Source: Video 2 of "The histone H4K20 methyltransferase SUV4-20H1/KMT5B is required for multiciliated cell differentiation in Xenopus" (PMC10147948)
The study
The authors block production of SUV4-20H1 and SUV4-20H2, enzymes that add further methyl groups to monomethylated histone H4 lysine 20, by injecting translation-blocking antisense morpholinos into early Xenopus embryos. They then examine the larval epidermis, whose multiciliated cells carry motile cilia.

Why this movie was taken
It is a live test of liquid flow along the skin of a double-morphant tadpole (morpholinos against both suv4-20h1 and suv4-20h2); Video 1 is the matching control-morpholino film. An aqueous dye is ejected close to the embryo surface; it appears red-orange here and is a flow tracer, not a cell or gene marker. It is a single-panel colour view on a blue background. Two animals are visible, one above the other, with a dye-filled needle entering from the lower right. The paper does not say which animal is the double morphant, or what the other one is. Species (X. laevis or X. tropicalis), stage, frame interval and scale are not stated for this movie; many frames are repeats.

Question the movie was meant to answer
How does dye released near the skin of a double-morphant tadpole move, if at all, and in what direction and how fast?

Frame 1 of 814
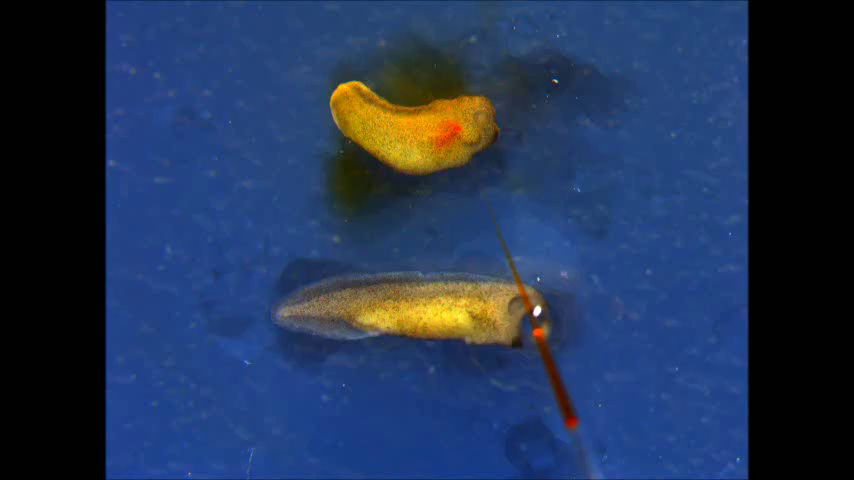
The system is the ciliated skin of Xenopus tadpoles. In the normal larval epidermis, multiciliated cells are scattered among mucus-secreting goblet cells, ionocytes and small secretory cells. Each carries a hundred or more motile cilia, anchored on basal bodies held in an apical actin network. When the basal bodies share one orientation and the cilia beat in coordination, they drive water over the skin, broadly from head to tail. Dye released near the skin therefore reads out the combined output of many cells too small to resolve here. The experiment asks whether that output persists when SUV4-20H1 and SUV4-20H2 are depleted; in Xenopus, the same double knockdown lowers H4K20me2 and H4K20me3 and raises H4K20me1 (PMC3561085).

Both animals lie with their heads toward the same side. The lower one has a straight axis, a clear fin, a distinct eye and a dark cement gland; the upper one is short, bent, without an evident fin, and has only a faint eye outline. The control film shows the same pair in the same places with dye put on the straight animal, so the short one is almost certainly the double morphant. Its weak eye fits the reduced eyes reported after this knockdown (PMC3561085). A dye patch already sits on its flank behind the head, and dilute dye stains the water over its back and under its tail, so earlier releases probably preceded this frame. The needle fades out of focus as it points toward that patch. One frame cannot yet show flow.

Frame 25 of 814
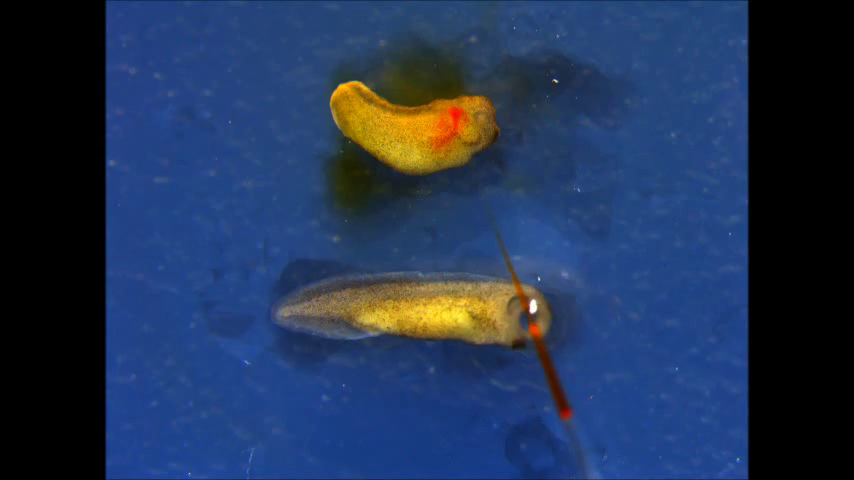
The operator delivers fresh dye to the short animal's skin here. The patch behind its head holds its place and softens slightly, then a bright spot appears beside its dorsal edge at the moment the rear of the dye column jumps toward the tip. The spot lies close to the extended line of the needle, so the fine tip probably reaches this skin out of focus.

The older dye has not been drawn into a stream toward the tail before the puff arrives. Coordinated multiciliated cells would be expected to pull it out that way: in the control film, dye leaves the release site and streaks down the straight animal's trunk. Weak or absent ciliary flow is a reasonable guess. Too few cilia, poor beating or misaligned basal bodies could each cause this. Dye held in surface mucus is another explanation, and because many frames are repeats, little real time may have passed. The straight animal receives no visible dye.

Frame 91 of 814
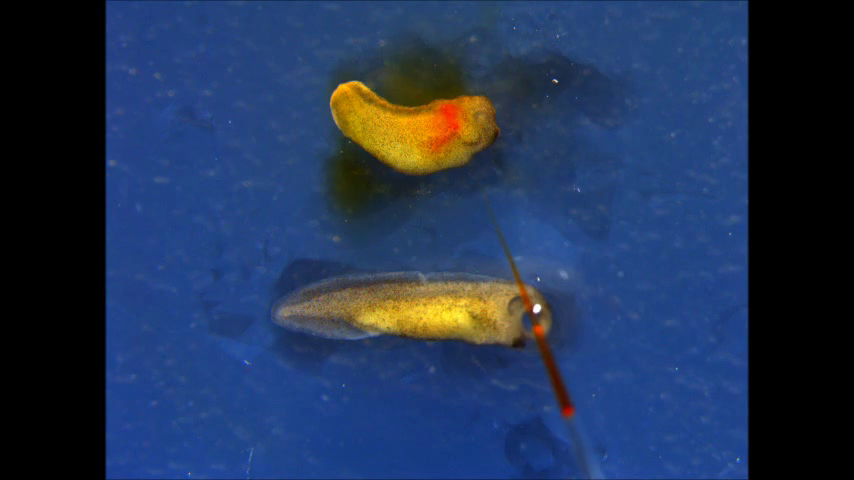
The fresh dye on the short animal is loosening into the patch around it and creeping only slightly along the skin. The compact dorsal spot broadens, loses its sharp edge and merges with the fainter dye beneath. The patch's centre shifts tailward by about 1-2% of the animal's length, and no streak forms along the flank.

Diffusion alone would push both ends of the patch outward, but here the head-side edge retreats tailward while the tail-side edge advances. Something therefore carries dye slowly toward the tail: leftover motion from the ejection, a slow bath current, or weak residual ciliary flow. Multiciliated cells beating strongly in a shared direction should move it much farther; in the control film dye crosses about a quarter of the body length in a similar run of frames. The guess of weak ciliary flow gains modest support, though mucus could also be retaining the dye. With repeated frames, no speed can be given. The straight animal's skin still receives no visible dye.

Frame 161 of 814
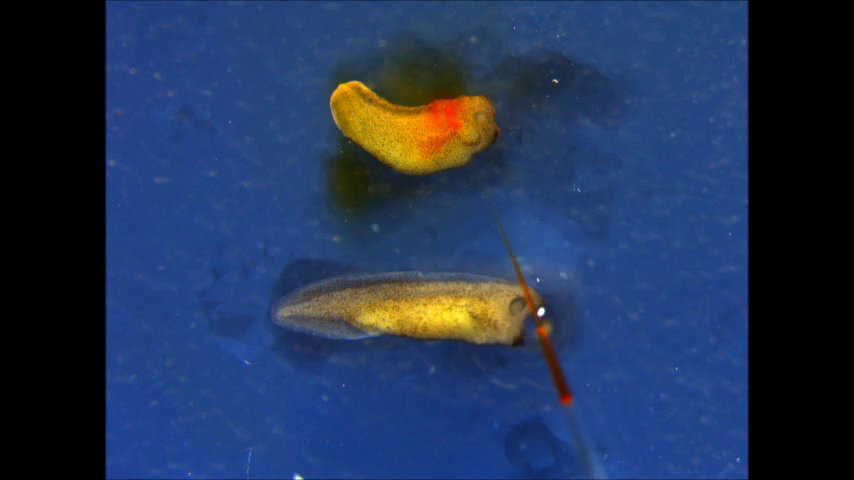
The short animal's skin receives more dye but still does not carry it away as a stream. The dye column in the needle shortens early in this interval, just as the patch behind the head brightens, which supports a fresh release onto this animal. The bright area then widens along the back toward the tail while its head-side edge stays nearly fixed, and the fainter dye below remains on the flank.

Because new dye was added, this widening cannot be read as transport alone. Ejection momentum and local spreading could produce it, though the repeated tailward bias leaves open a slow residual flow from some beating cilia. Strong, aligned ciliary beating would be expected to draw the added dye into a streak over the trunk, and none forms. Reduced flow therefore remains the better guess, with mucus retention and brief real time as alternatives. The straight animal still receives no visible dye.

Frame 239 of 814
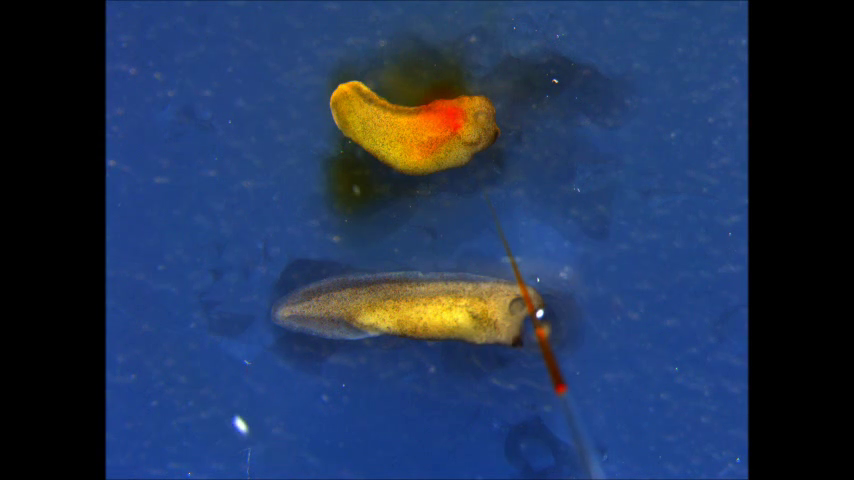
The short animal's skin receives another puff of dye, and its cilia still do not draw it out into a stream. Midway through, the rear end of the dye column advances toward the tip although the needle itself shifts slightly the other way, which is good evidence of release. The patch behind the head brightens on its head side, and some dye lifts just beyond the dorsal outline. The patch spreads a little tailward, but it remains one compact cloud, with fainter dye still below it on the flank.

The surrounding water now matters. Two loose particles, one of them far from either animal, drift tailward and dorsally and jump farther when the puff arrives, so ejection stirs the bath. That motion could add to the dye's tailward bias without any ciliary work. It does not easily explain the slight drift of the dye down the flank, which runs opposite to the particles' dorsal course. Poor ciliary transport remains likely, with a slow residual flow or mucus retention still possible. The straight animal receives no visible dye.

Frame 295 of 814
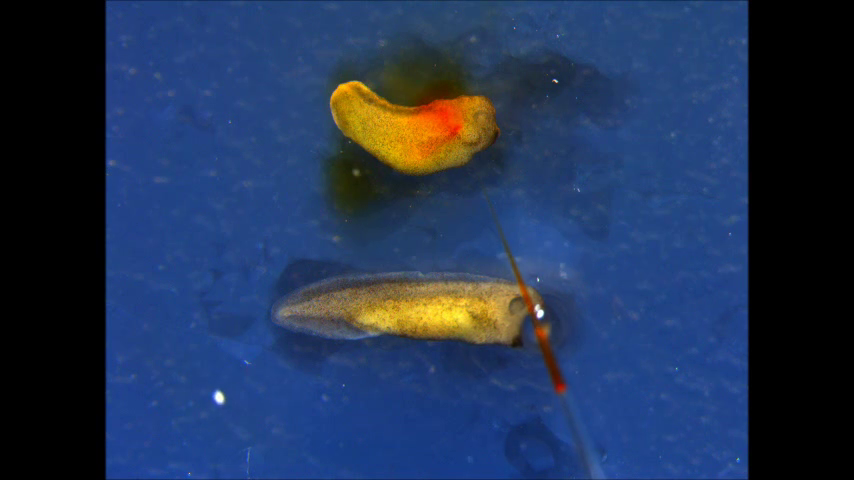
The short animal's skin holds the dye almost in place during what looks like a cleaner test, because the needle and its dye column stay nearly still and no fresh puff is evident. The patch behind the head softens and fades into its surroundings, with only slight spreading toward the tail and down the flank. It neither detaches nor forms a streak.

The free particle away from both animals keeps drifting tailward and dorsally, but more slowly and with less blur, so the bath is probably settling after the last disturbance. It travels much farther than the dye's visible shift. The dye therefore probably sits in slow water beside the skin or in mucus, where effective ciliary beating should be felt most strongly. Weak or uncoordinated beating fits this, although the particle may be at another depth and mucus retention remains possible. These frames cannot separate missing cilia from immotile or misaligned ones. The straight animal still receives no visible dye.

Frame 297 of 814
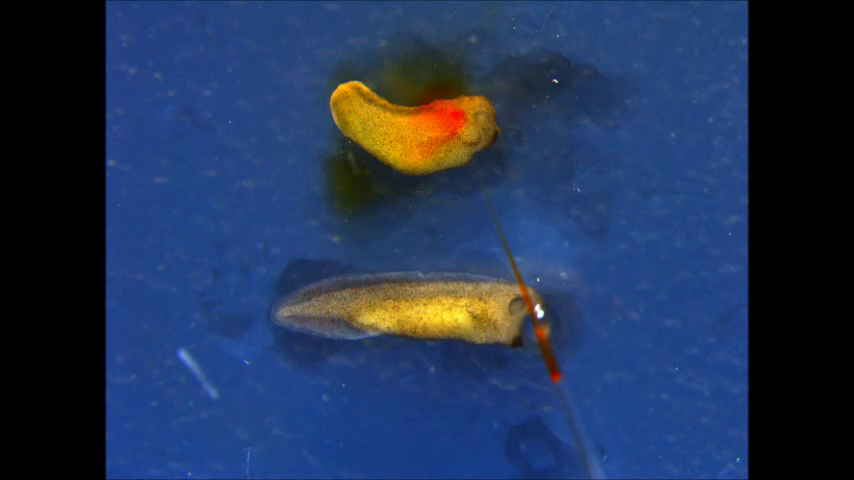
The operator delivers another puff of dye to the short animal's skin, so the change over these two frames is ejection, not ciliary transport. The rear end of the dye column jumps toward the tip while the needle itself stays put, which is cleaner evidence of release than the earlier shifts. The patch behind the head brightens at once and gains a sharper edge on its head side, opposite to the tailward spread expected from normal ciliary flow.

The two suspended particles, which lie well apart, smear together tailward and dorsally while both animals stay still. That shared jerk, timed with the release, probably reflects water pushed by the ejection. One particle lies beyond the straight animal's tail, but its movement should not be credited to that animal's cilia, and that skin remains untested. The frame 295 settling period has ended, and the useful evidence will be whether this fresh dye now stays or streams.

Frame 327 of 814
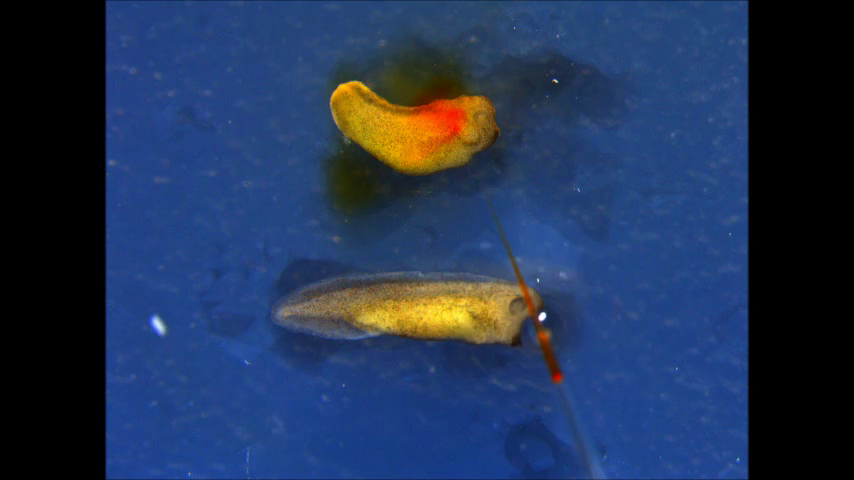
The fresh dye stays on the short animal's skin, so ciliary beating there is still not producing an obvious tailward current. With the needle and its dye column nearly still, the patch behind the head loses its sharp head-side edge and softens, but forms no streak along the flank. That looks like the ejection pulse dying away, followed by local mixing.

The particle beyond the straight animal's tail supports this: its motion blur shrinks from a long streak to a short dash to almost a spot as it drifts tailward and dorsally. Water pushed by a puff slows like this, whereas steadily beating cilia would keep supplying momentum to nearby fluid. This strengthens the frame 297 reading that the jerk came from the release.

Only about three distinct images span the interval, so the test is brief. Weak or uncoordinated ciliary flow remains likely, with mucus retention still possible. The straight animal is still untested.

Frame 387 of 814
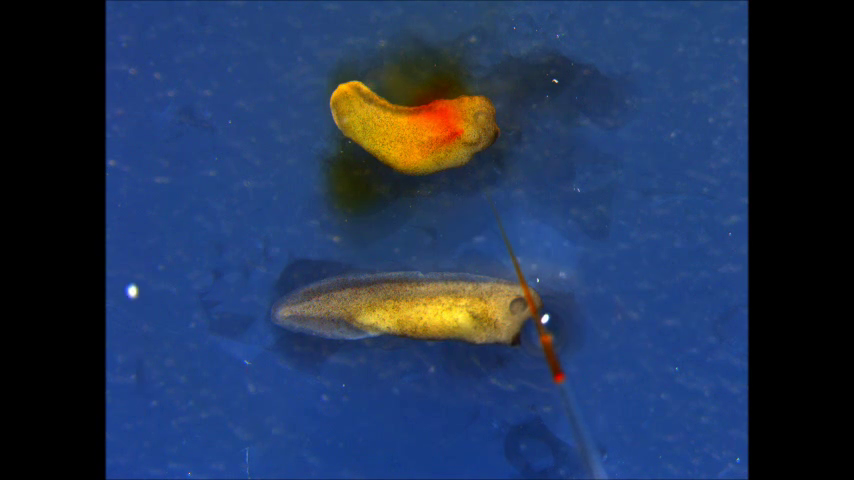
The short animal's skin clears its dye only very slowly over a longer quiet stretch than before, so its multiciliated cells show no effective collective pumping at this site. The patch behind the head pales and blurs a little, especially at its head-side and lower edges, but does not lengthen into a tailward stream. Its total dye falls only slightly while its centre moves tailward and a little ventrally by about 2% of the animal's length, and the head-side edge retreats. Symmetrical diffusion would not shift the whole patch one way, so a slow net drift is present.

The bath is running down meanwhile: the particle beyond the straight animal's tail moves tailward and dorsally in steadily shorter steps, shrinking from a dash to a nearly round spot. Residual bath motion could help move the dye tailward, but not ventrally. Weak residual ciliary flow is therefore a fair guess. The dye column hardly shifts, so no new release is evident.

About five distinct images make this a better test, though mucus retention could still slow the dye. In the control film, the straight animal's skin empties the release site within a shorter run of frames.

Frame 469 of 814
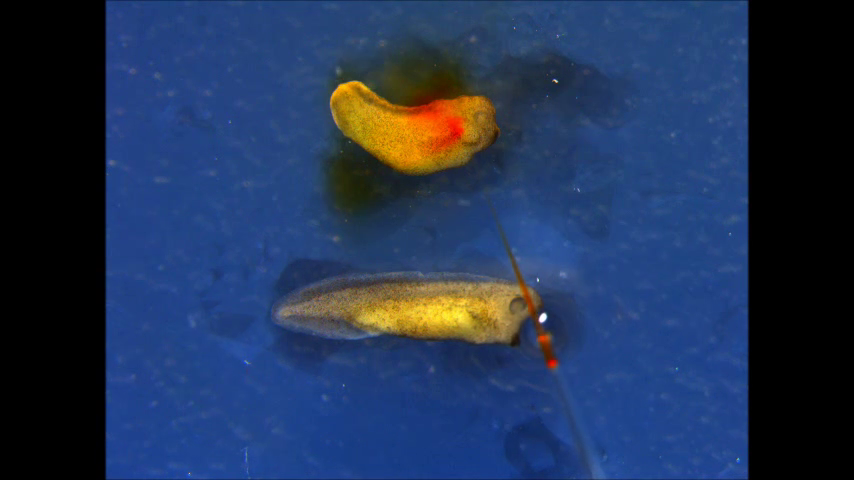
The short animal's skin receives another puff of dye and again fails to carry it off in a stream, repeating the result of frames 297 to 387. Early in the interval the rear end of the dye column jumps toward the tip while the needle barely moves. The patch then gains a bright, sharp spot on its head side, and the particle beyond the straight animal's tail streaks tailward and dorsally out of view. That shared timing again points to ejection.

Afterward the column stays put and the bright spot softens, creeping tailward and ventrally by only 1-2% of the body length. A faint new particle near the straight animal's tail drifts tailward and dorsally in shortening steps, consistent with the bath settling rather than with that animal's cilia. The dye and the particle differ in their dorsal-ventral course, so bath motion alone does not account for the creep.

The repeated failure makes weak, absent or misaligned ciliary beating more likely than a chance poor placement of one puff. Mucus retention could recur too, so it is not excluded. The straight animal still has no visible dye.

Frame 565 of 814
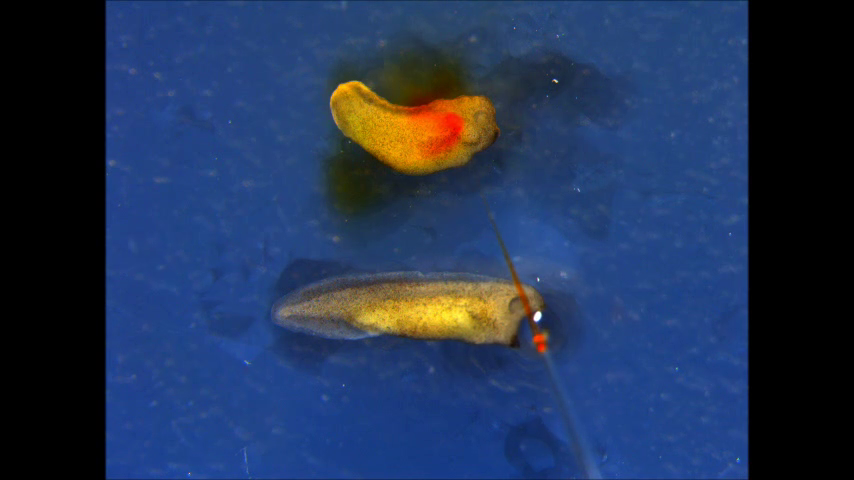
The short animal's skin now carries dye from several puffs because its cilia have not cleared the earlier ones. For the first part of the interval the patch behind the head softens and drifts a little tailward and down the flank, by about 1% of the body length in each direction. The needle then jerks and the rear of its dye column moves toward the tip in two steps, leaving a visibly shorter column. The patch brightens at its head-side edge as this happens, so this is another release. Afterward the column holds steady, while the new dye loses its sharp edge and blends into the older dye, without forming a tailward streak. The water just over the back has also grown darker with dye, so some is passing over the dorsal outline.

In the control film, the straight animal's skin sweeps each puff well down the trunk. Here dye builds up between puffs, which supports weak, absent or misaligned beating. It also partly fits mucus retention, since a sticky layer would accumulate dye too. Nothing here separates cilia that are missing from cilia that are present but ineffective. The straight animal still receives no visible dye.

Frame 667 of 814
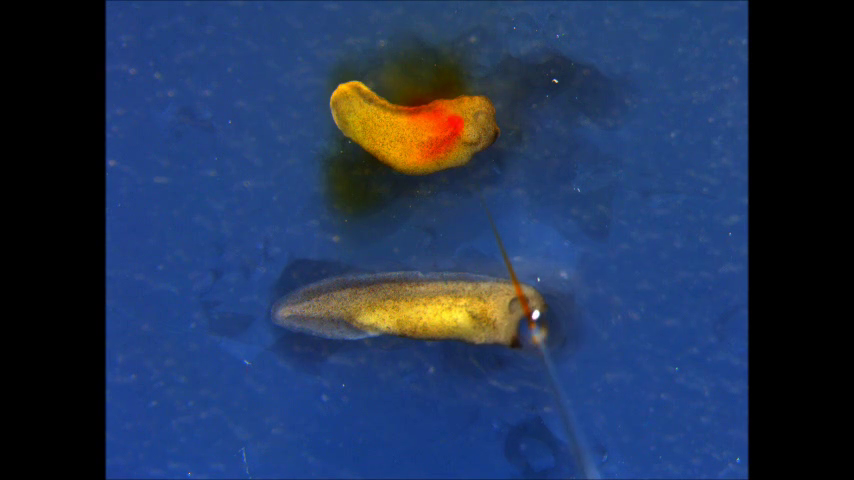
The short animal's skin moves its dye only slightly through a long quiet stretch, then receives another puff. While the needle and dye column stay nearly still, the patch behind the head pales and loses its sharp head-side edge, but neither detaches nor streams along the flank. Its centre creeps tailward and ventrally by about 2% of the body length, and the head-side edge retreats. Near the end the needle twitches, then the rear of the column passes the last bright drop and a compact bright spot appears at the patch's head-side dorsal edge, marking ejection.

The new spot lies close to the line of the needle, supporting a fine tip that reaches this animal out of view. The needle points dorsally and somewhat tailward, so its jets could push older dye tailward, but not down the flank, and the creep goes on between puffs. A slow residual ciliary flow fits it better, although a bath current near the skin is not excluded.

Strong, aligned beating is still missing, with mucus retention possible. The fresh dye has had no time to move, and the straight animal receives none.

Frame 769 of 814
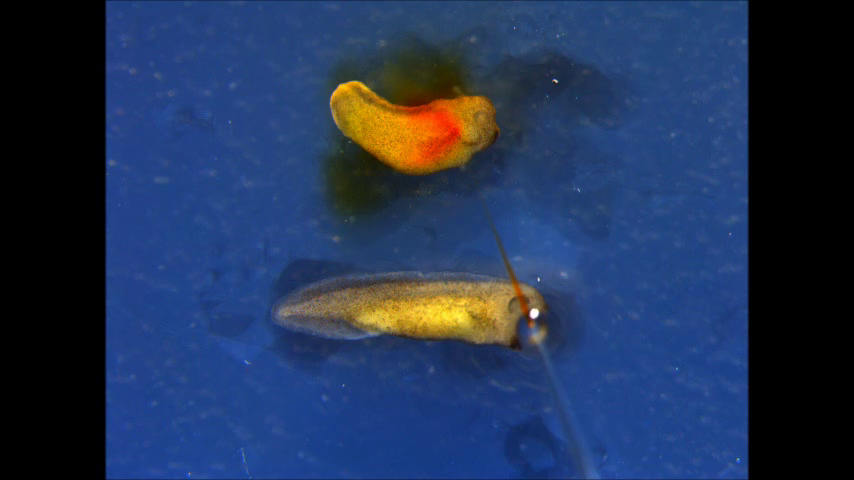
The short animal's skin gives the puff from frame 667 time to move, and its cilia carry it only a very short way. The compact spot behind the head loses its rounded edge, pales and merges with the older dye, and no tailward streak forms. The patch's head-side boundary retreats tailward by 1-2% of the body length and its centre creeps tailward and ventrally by about as much or slightly more, while the total dye hardly changes. Effective ciliary flow clears this upstream edge first as it brings in clean water, and in the control film that clearance is complete in fewer frames. Here it only begins. The needle and its dye column barely move, so no new puff is evident to confuse the reading.

This repeat strengthens the case for feeble transport, from too few, weak or misaligned cilia, although mucus may also slow the dye. In other work, multiciliated cells lacking these enzymes have fewer, shorter cilia, a reduced apical actin cap and sometimes clumped basal bodies (PMC13057974). Dye cannot show whether that is the cause here. The straight animal receives no visible dye.

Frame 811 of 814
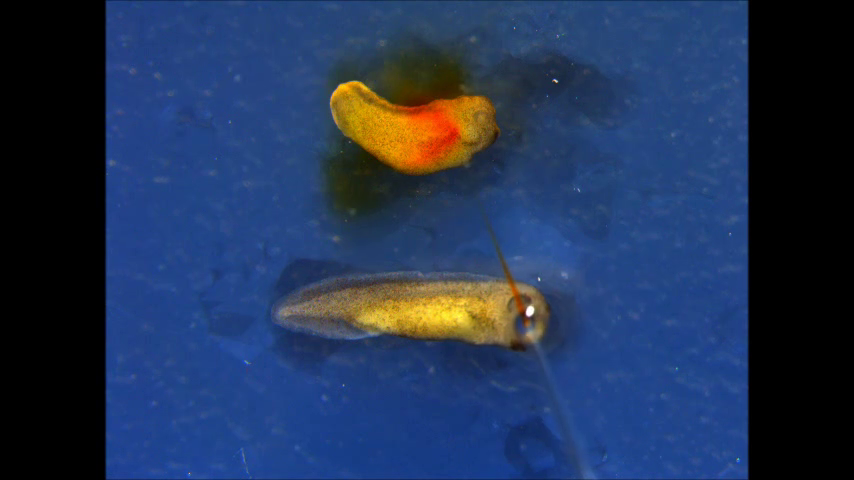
The short animal's skin ends the movie still holding its dye, with no sign of strong pumping by its multiciliated cells. The patch behind the head keeps nearly the same outline, softens slightly and shifts tailward and ventrally by about 1% of the body length. The needle moves a little, but no new puff brightens the skin. This creep continues at about the same pace as in the previous interval, although any ejection pulse has had longer to die away. A slow, steady flow, perhaps from a few working cilia, is therefore a better guess than leftover jet motion, though a bath current could also persist.

The dye-stained water over this animal's back is now darker than at the start and continuous with the patch, so some dye does leave the skin dorsally; the stain under the tail has barely changed. Mucus therefore does not hold all the dye.

Some of these frames may be repeats, so the small movement gives no speed. The straight animal was never visibly dyed here; its strong flow is seen in the control film. Dye alone cannot identify the ciliary defect.

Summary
In normal Xenopus larval skin, scattered multiciliated cells beat in a shared direction and drive water broadly from head to tail. Dye left near the skin reads out their combined output. Here the short, bent animal receives seven puffs behind its head, at frames 25, 107, 203, 297, 407, 515-529 and 663-665. Its skin barely moves them. After each puff the dye's sharp edge softens, and the patch creeps tailward by about 2-3% of the animal's length before the next puff or the end of the movie, increasingly with a ventral drift. The head-side edge retreats slightly each time, so this is slow transport as well as diffusion. Suspended particles jump with puffs and then slow as the ejected water loses momentum. By frame 811 the accumulated patch extends farther tailward and down the flank than at frame 1, and more dye has passed over the back. Weak, sparse or misaligned ciliary beating is the likeliest cause, with some mucus retention possible.

The control film shows the same two animals in the same places, with dye put on the straight one. The short animal is therefore almost certainly the double morphant. The straight animal is never visibly dyed in this movie.

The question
The movie largely answers it. On the double-morphant skin, dye stays mainly at the release site and drifts slowly tailward and ventrally. Frames 327-387, 565-649 and 667-811 show this best, because no new puff is evident. Growth of the patch across the whole movie also includes added dye, so it cannot all be read as transport. In the control film each puff leaves the release site and crosses roughly a quarter of the straight animal's length in 60 frames, reaching the tail. Per frame, the morphant's dye moves more than ten times slower, assuming the two films play at similar rates. No absolute speed can be given without a scale and frame interval, and dye cannot reveal which part of ciliary function fails.

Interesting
1. The slow creep has the normal head-to-tail sense and continues steadily after the last puff. The particles' dorsal drift and the needle's dorsal aim do not explain its ventral part. A few working cilia could; a bath current near the skin is the rival. I am confident of the drift, not its cause. Beads released from the opposite side, with high-speed cilia imaging, would separate these.

2. The dyed animal is short and bent, with a faint eye. Reduced eyes are known in these morphants (PMC3561085), so poor flow could be part of a broad defect. Against that, multiciliated cells lacking the SUV4-20H1 enzyme have fewer, shorter cilia beside normal neighbours in mosaic skin (PMC13057974). Flow over such mosaic skin would test whether the local loss is enough.

3. Neither animal glides, yet the control film shows strong flow over the straight one while it stays put. Immobility is therefore no sign of failed cilia; anaesthesia or mounting is more likely. Unrestrained gliding assays would show whether the morphant has lost propulsion.

